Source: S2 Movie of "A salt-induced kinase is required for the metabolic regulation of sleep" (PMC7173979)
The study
The authors ask how sleep and energy stores are linked in the nematode C. elegans, focusing on KIN-29, the worm's only salt-inducible kinase. They combine mutants, cell-specific transgenes, ATP and fat measurements, and video tracking of behaviour.

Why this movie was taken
It belongs to a test of where in the cell KIN-29 acts. The worm is an adult carrying a transgene for KIN-29 fused to GFP and strong nuclear localization signals, expressed constitutively from the odr-4 promoter (12 pairs of sensory neurons). GFP is not what is imaged here: this is a greyscale behavioural video. One animal is in a single round well of a WorMotel, a multi-well chip filled with agar. In the paper's WorMotel assays worms have a thin layer of bacteria as food and are lit by red LED dark-field illumination. Single panel, no control animal in view. Playback is sped up 8 times; no clock or scale bar is printed, and the real frame interval is not stated for this movie.

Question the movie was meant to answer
How does this adult behave over time in its well, in terms of body movement and position?

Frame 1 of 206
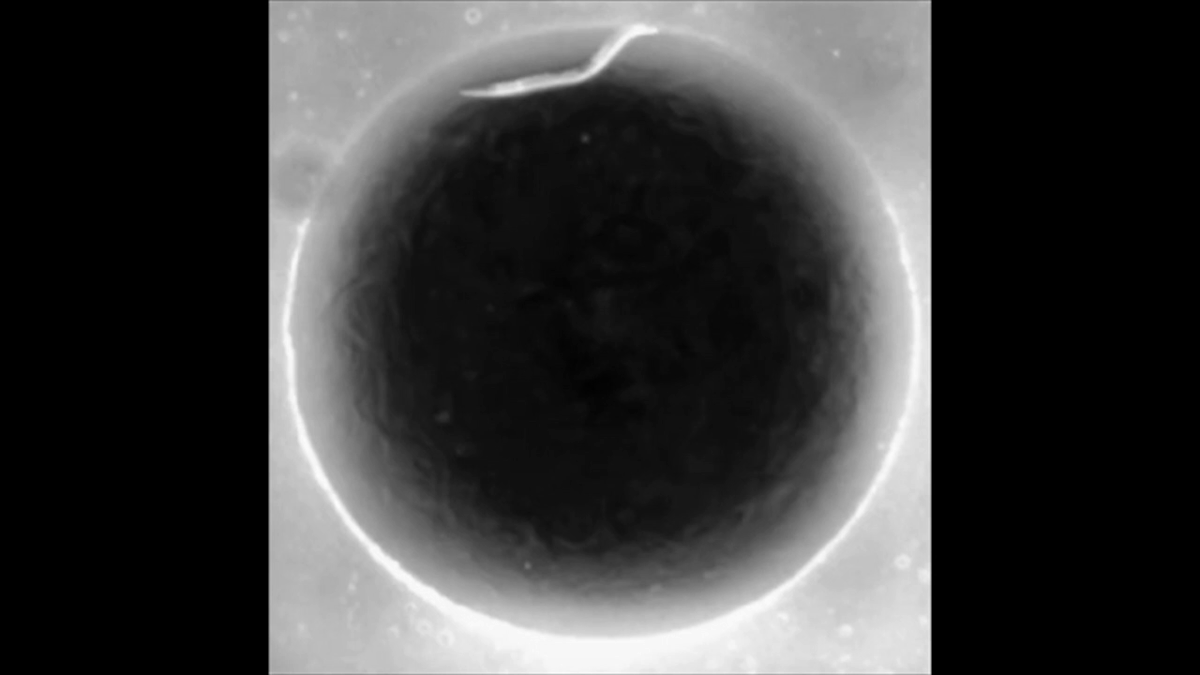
The system is one adult C. elegans whose movement reports the state of its nervous system. To crawl, motor neurons drive the dorsal and ventral body-wall muscles in alternation, so that bends travel along the body and push against the agar. Sensory neurons tune this activity to food and other cues, and sleep-promoting neurons such as RIS and ALA can suppress it, leaving a worm still but rousable. In other work, KIN-29 acts in sensory neurons to control gene expression, partly through the class II histone deacetylase HDA-4 [PMC7581299]. Here the transgene forces KIN-29 into the nuclei of 12 pairs of sensory neurons. If the kinase promotes sleep from the nucleus, this adult might spend unusual time immobile, even with food available.

The worm now lies at the margin of its well, one end at the rim and the rest along the sloping agar edge. The end away from the rim is probably the head: its first seventh or so is dim, and the brightest part of the body starts right behind it. In dark field the fatty intestine scatters strongly and the head weakly [PMC5473760], and the leading end of the study's awake wild-type worm looks the same. The body is nearly straight apart from one shallow double bend, without the regular sinusoid of steady crawling. That posture would fit quiescence, but also a pause, and one frame cannot separate them. Faint curved marks in the surface are probably old crawling tracks, suggesting the animal has been mobile earlier.

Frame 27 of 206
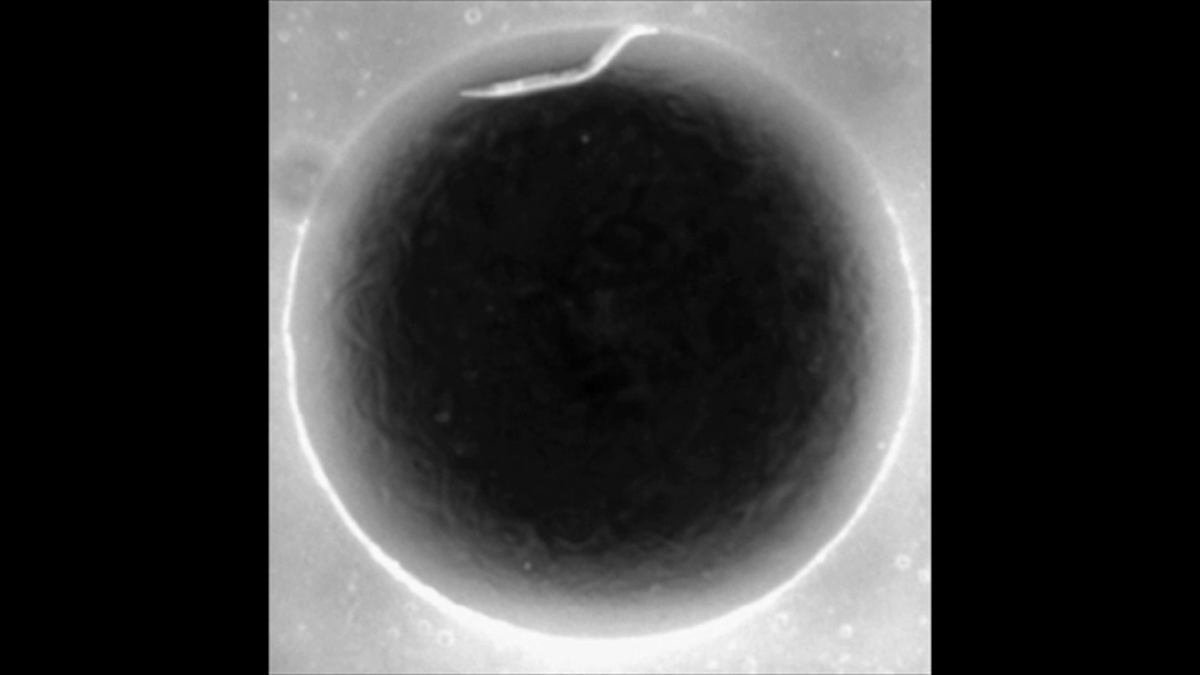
The worm's locomotor system stays silent over this stretch. No bend travels along the body, neither end advances or sweeps, and the animal keeps the same shallow double bend against the same piece of wall. This weakens the idea of slow exploration, since even a worm dwelling on food usually shifts its head or edges back and forth. The body-wall muscles are probably holding a fixed, low level of tone, with the alternating dorsal and ventral drive for crawling shut down.

That is what quiescence would look like, and it fits nuclear KIN-29 in the sensory neurons biasing the animal toward sleep. Immobility alone does not prove it: a long pause, illness or death would look the same at this resolution, where feeding movements of the pharynx cannot be seen. Sleep would require the worm to rouse, spontaneously or when stimulated, and it has not done so yet. Without the frame interval, I cannot say how long this bout has lasted.

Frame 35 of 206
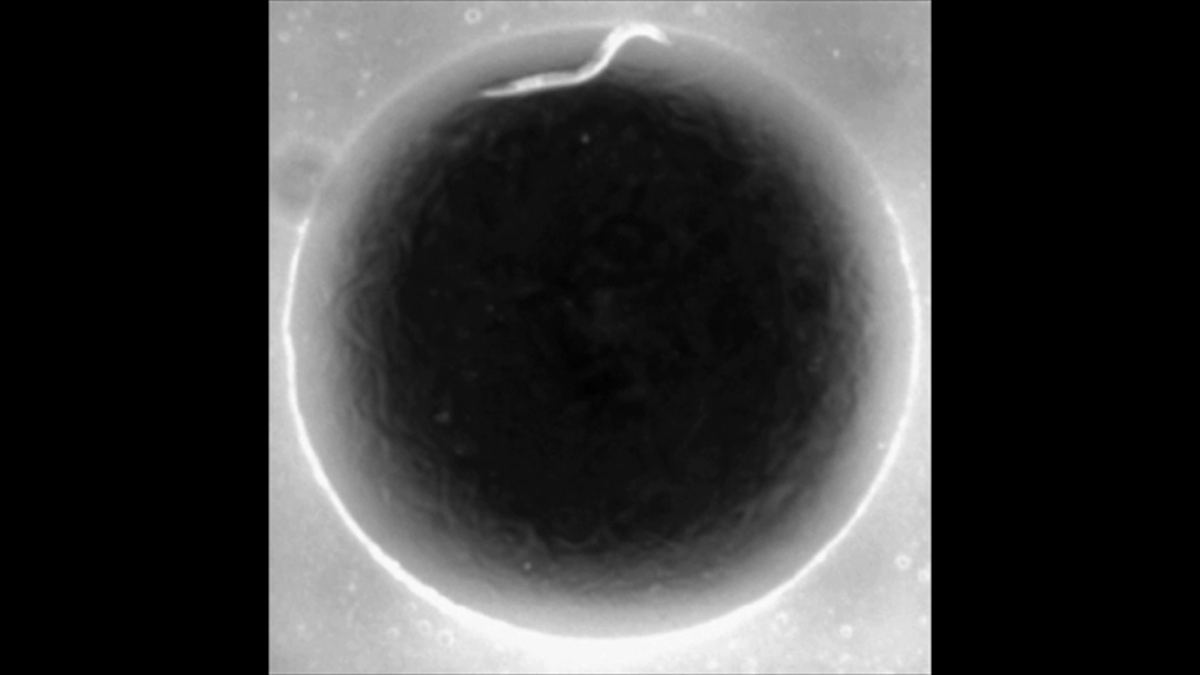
The worm's locomotor circuit switches back on. After holding its posture through most of this stretch, the animal slides along its own axis toward the rim by about 8 to 9% of its length. The rim end pushes on and hooks back toward the well, while the dim tip is drawn along behind. The middle bend stays almost fixed against the agar as the body passes through it. This is how crawling works: alternating dorsal and ventral contraction passes the bend along the body while the agar resists sideways slip. With the head probably at the dim tip, the worm is backing up tail first, so its first move is probably a short reversal, driven by the command interneurons for backward movement. The camera gives a new image only about every four frames, so the slide filled one gap between images and its speed within that gap is unknown.

The move rules out death and makes paralysis unlikely. With no visible stimulus, it could be spontaneous arousal from a quiescent bout, as reversible sleep predicts, or simply the end of a pause. Nuclear KIN-29 evidently does not prevent movement; any effect would be on how often and how long the worm stops.

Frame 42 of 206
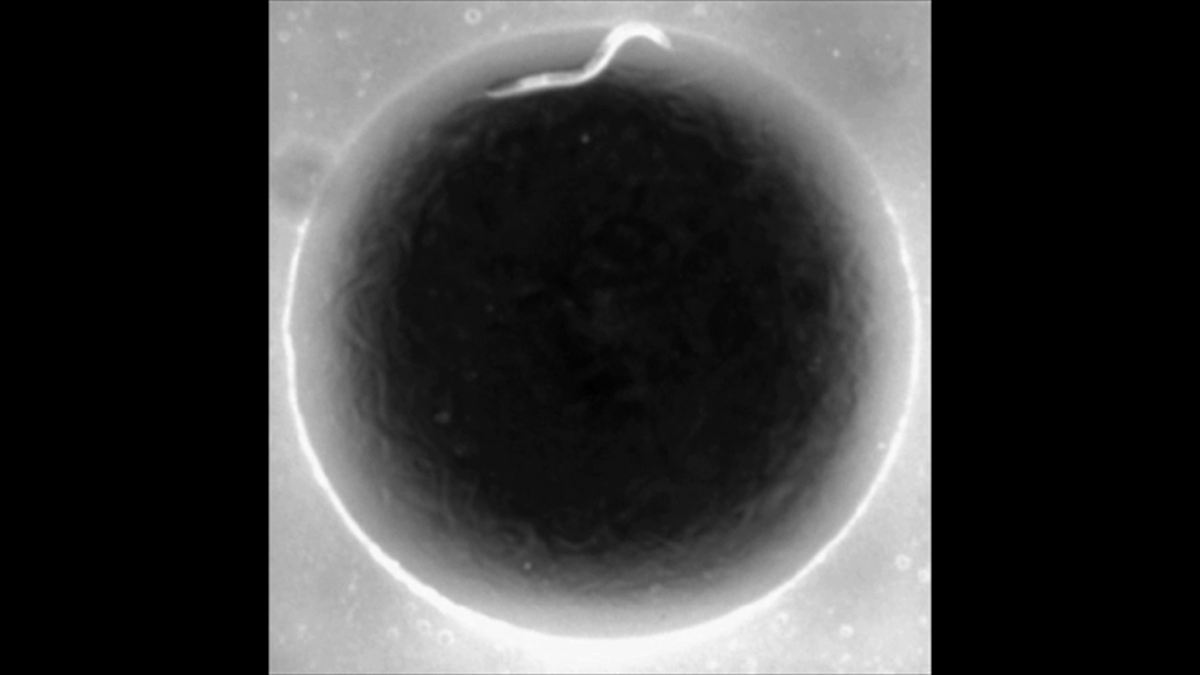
The worm backs up a little further but does not build a sustained run. The dim head end is drawn in by about 3% of body length, while the tail at the rim hooks slightly further back toward the well. The middle bend stays in place, so the displacement continues along the body's own axis in the same direction as before. The backward drive has therefore outlasted one step, but weakly: the motor circuit is shifting the body a few percent at a time and not passing repeated bending waves along it.

Small stirrings after a still period could be a brief arousal within a quiescent bout, but an awake worm dwelling on food also makes small, halting movements. Only one new camera image falls in this stretch, so it cannot show whether the animal paused between the two shifts. Nor can it tie the pattern to nuclear KIN-29.

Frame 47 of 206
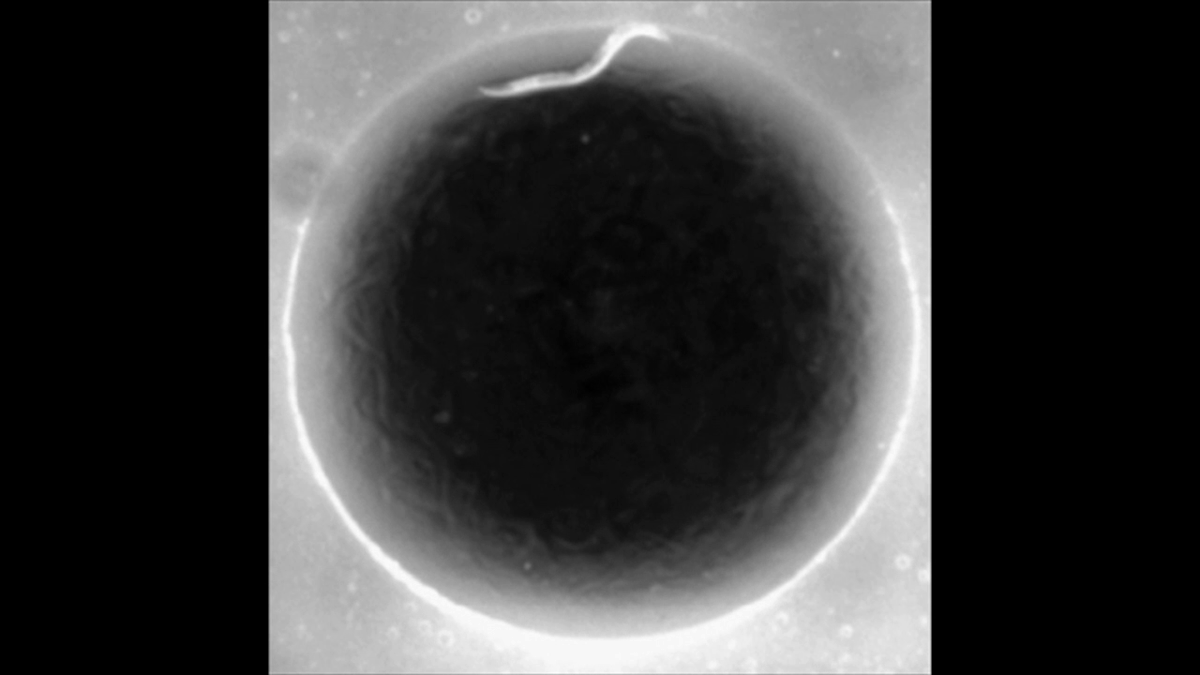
The worm's motor circuit reverses the direction of travel. The dim head first flexes slightly toward the wall, while the rest of the body barely moves. The body then slides toward the head by about 4% of its length, roughly undoing the previous small shift, and the hooked tail at the rim is drawn back and flattens. The middle bend holds its place, so the body again slips through its own curve.

The command interneurons have probably switched from backward to forward drive. The order makes sense for forward crawling, in which a head bend comes first and the body follows it.

A head movement followed by a short forward slide suits an awake or roused worm better than unbroken quiescence, though stirring within a sleepy period remains possible. Any sleep-promoting effect of nuclear KIN-29 is not holding this animal still now.

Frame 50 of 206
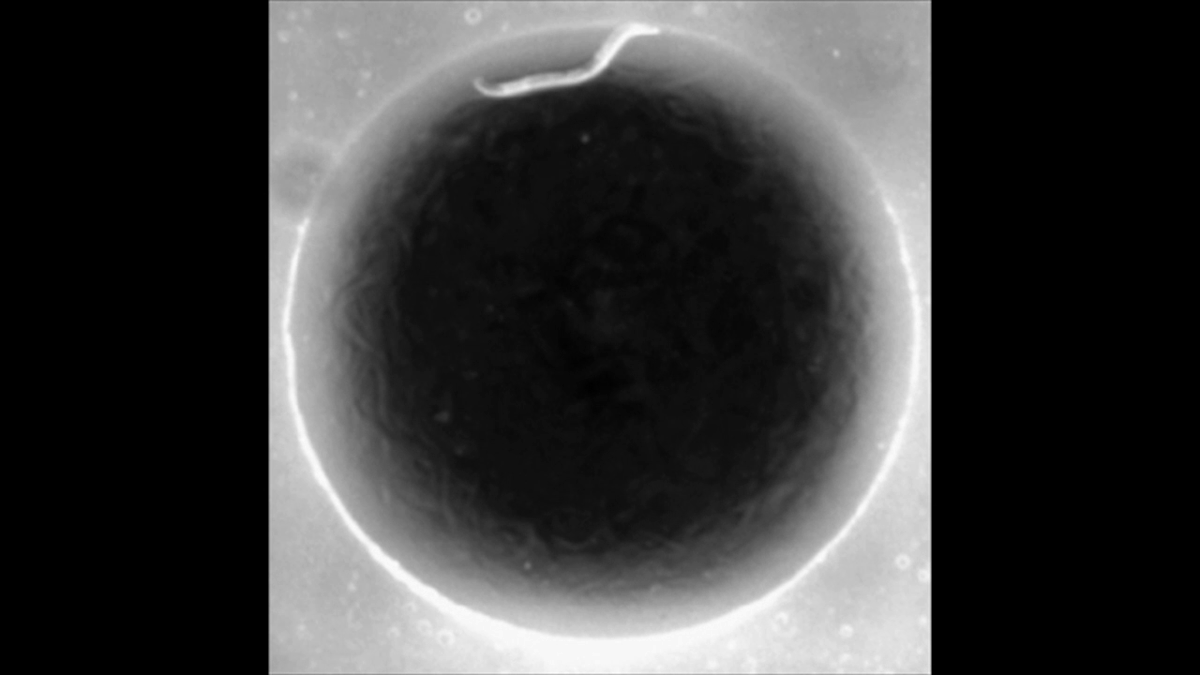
The worm's motor circuit pushes again in the forward direction it had just adopted. The body slides about 3 to 5% of its length toward the head, and the head curls against the wall. The tail end is drawn back along the rim and loses its hook as it follows the body's path, while the middle bend again stays fixed against the agar.

Body-wall muscles on the wall side of the head have probably shortened, deepening a local bend. The head's muscles are innervated largely separately from those of the body, so it can probe sideways while the body advances, and this curl looks like such probing against the wall.

Two forward pushes in successive camera images show renewed but weak motor drive. This fits stirring after quiescence or slow movement while awake, and does not isolate an effect of nuclear KIN-29.

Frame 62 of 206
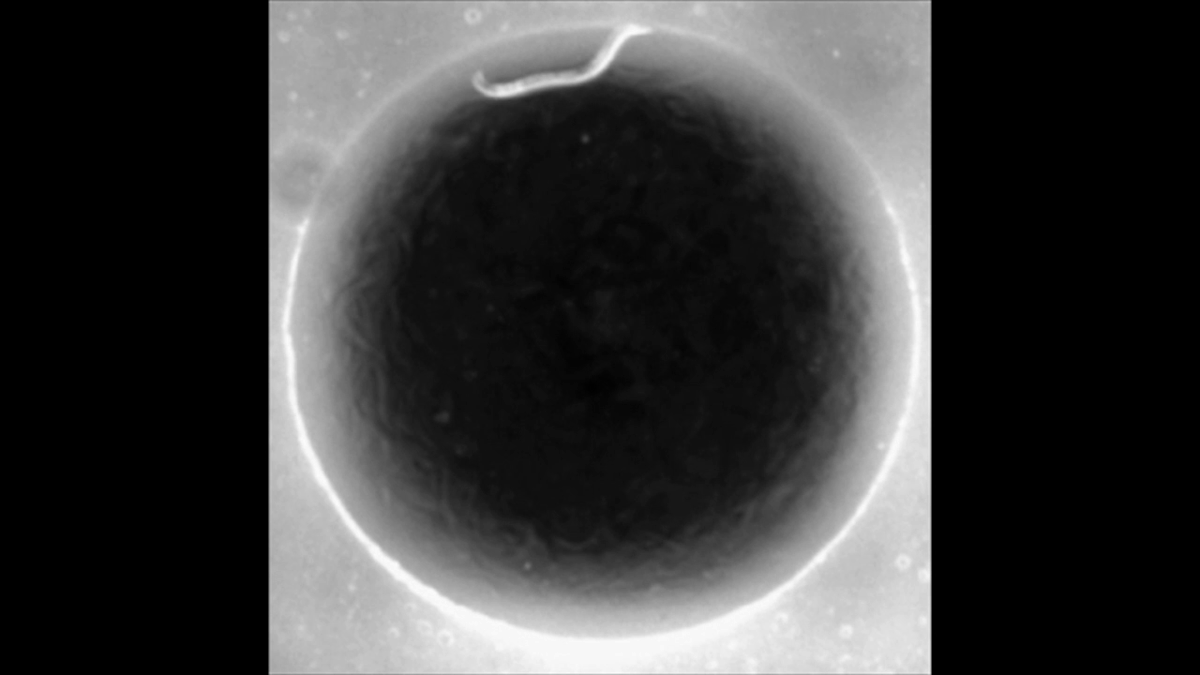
The worm moves its head while the rest of the body is nearly still. Over the first part of the interval the muscles on the head's wall-facing side probably relax, because the curl slowly opens, though the tip still points partly toward the wall. By the end that side contracts again: the head curls to about 70 degrees from the body axis, more deeply than before. The body slides forward by about 2% of its length, and the tail end at the rim is drawn in by nearly 5%.

This is the third small push toward the head, so forward drive now looks sustained, if weak. Opening and closing a bend in the head while the body barely moves is typical of C. elegans head searching. The bend stays on one side, however, so this is not yet a full side-to-side swing.

Head movement during a pause of the body argues against full quiescence at this moment, but a lightly roused animal could look the same.

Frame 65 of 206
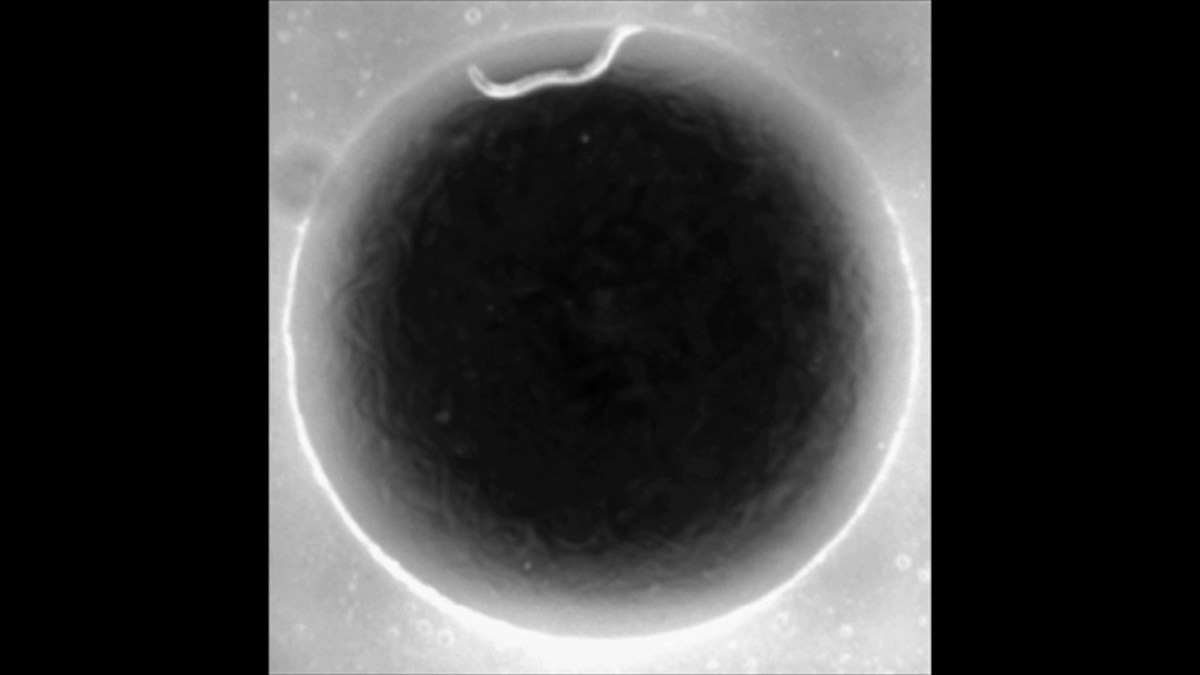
The worm makes another forward push, and this time the bend spreads from the head into the body. The animal advances about 3% of its length while the tail end is drawn in along the rim. The tight head curl becomes a broader bend with the tip extending beyond it. Behind it, the formerly almost straight stretch takes on a shallow opposite bend. Motor neurons have probably recruited muscles on opposite sides in adjacent segments, so this looks more like the beginning of a crawling wave than a local head movement.

The leading end looks blunt, while the rim end tapers finely, which agrees with the head being the dim, free end. The wave is starting at the head and passing backward, as forward crawling requires.

Forward drive is strengthening but remains slow, which fits arousal or slow, awake movement along the wall.

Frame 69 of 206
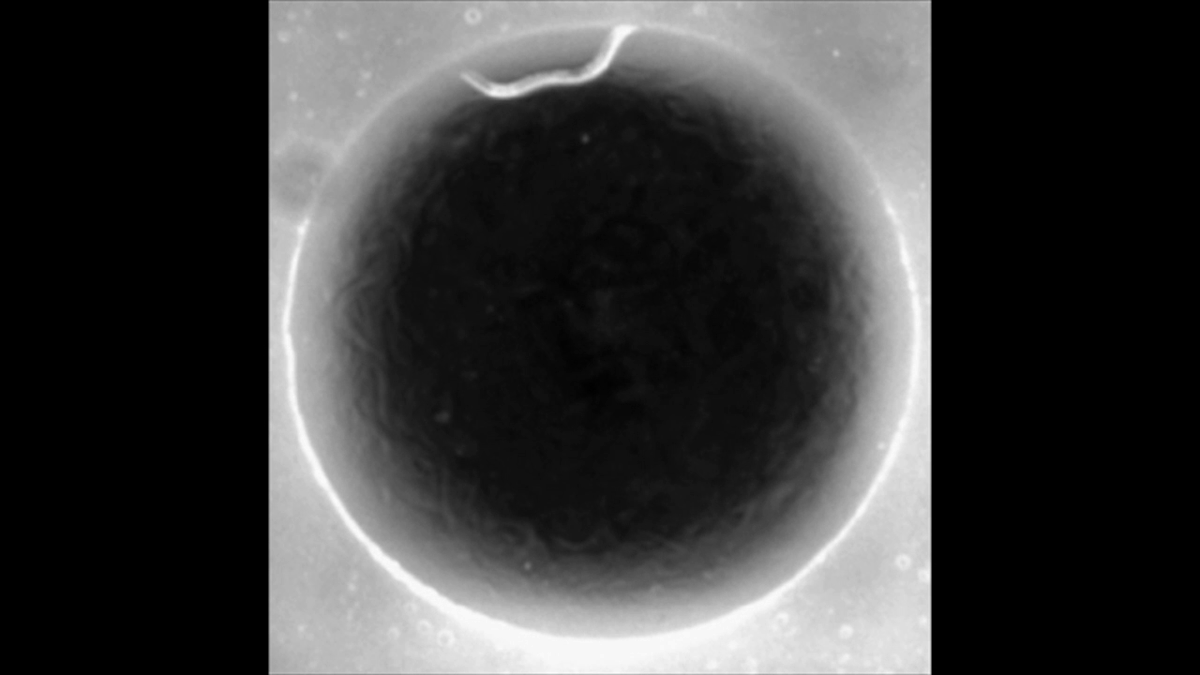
The worm's head begins to open its curl while the forward push of the body stops. The head swings away from the wall, from about 60 to about 40 degrees from the body axis, but it still bends to the wall side. Muscles on the wall side have probably relaxed, perhaps with contraction of those opposite. The tail end is drawn in at the rim by another 2 to 3% of body length, while the trunk between head and middle bend does not slide. The shallow opposite bend behind the head persists.

The crawling wave that seemed to begin at the last note is therefore not being carried down the body as a full stride. The forward command is weakening before it has recruited the whole length, although the tail is still catching up.

Halting arousal and slow, awake movement both remain possible.

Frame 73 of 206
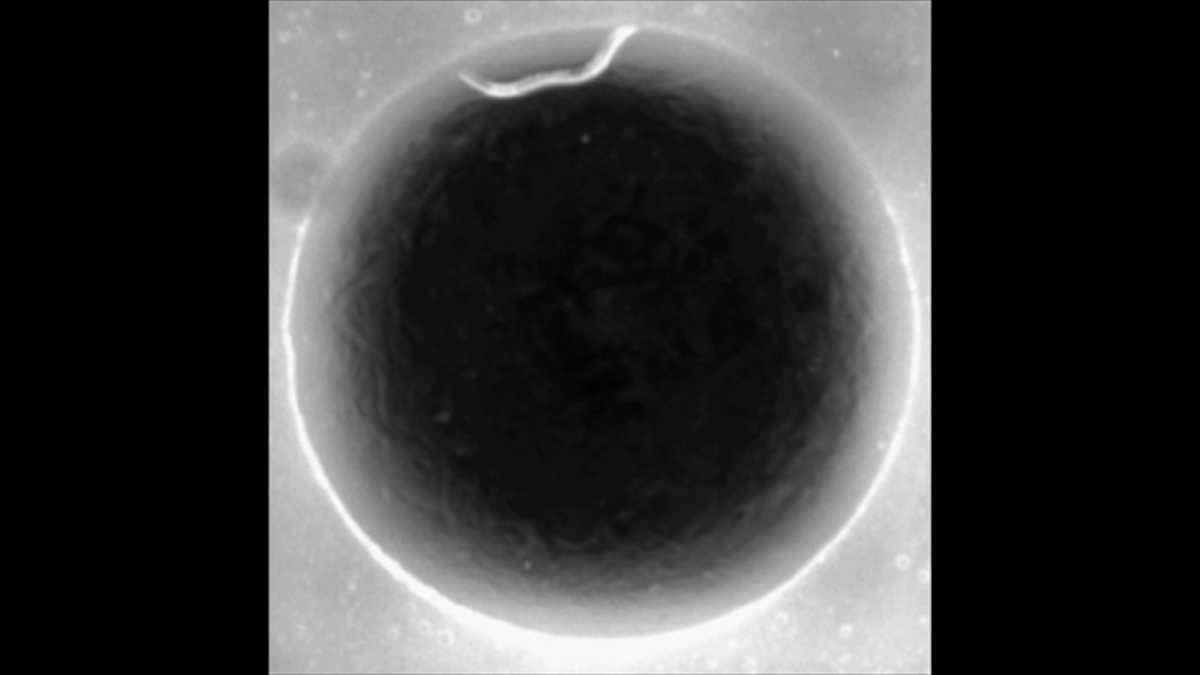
The worm's motor circuit comes close to rest after the forward pushes. The head extends by only about 1% of body length and keeps its bend toward the wall. The trunk, the middle bend and the tail at the rim stay put. The muscles that hold the head bend are probably keeping their tone while the alternating drive for crawling has dropped out.

The head looks thin here because it is seen extended and unlit beside the bright intestine, so its narrowness does not make it a tail.

The half-wave that began earlier has not developed into crawling. Only one new camera image falls here, so the pause is too short to say whether the animal is lapsing back toward quiescence or simply dwelling.

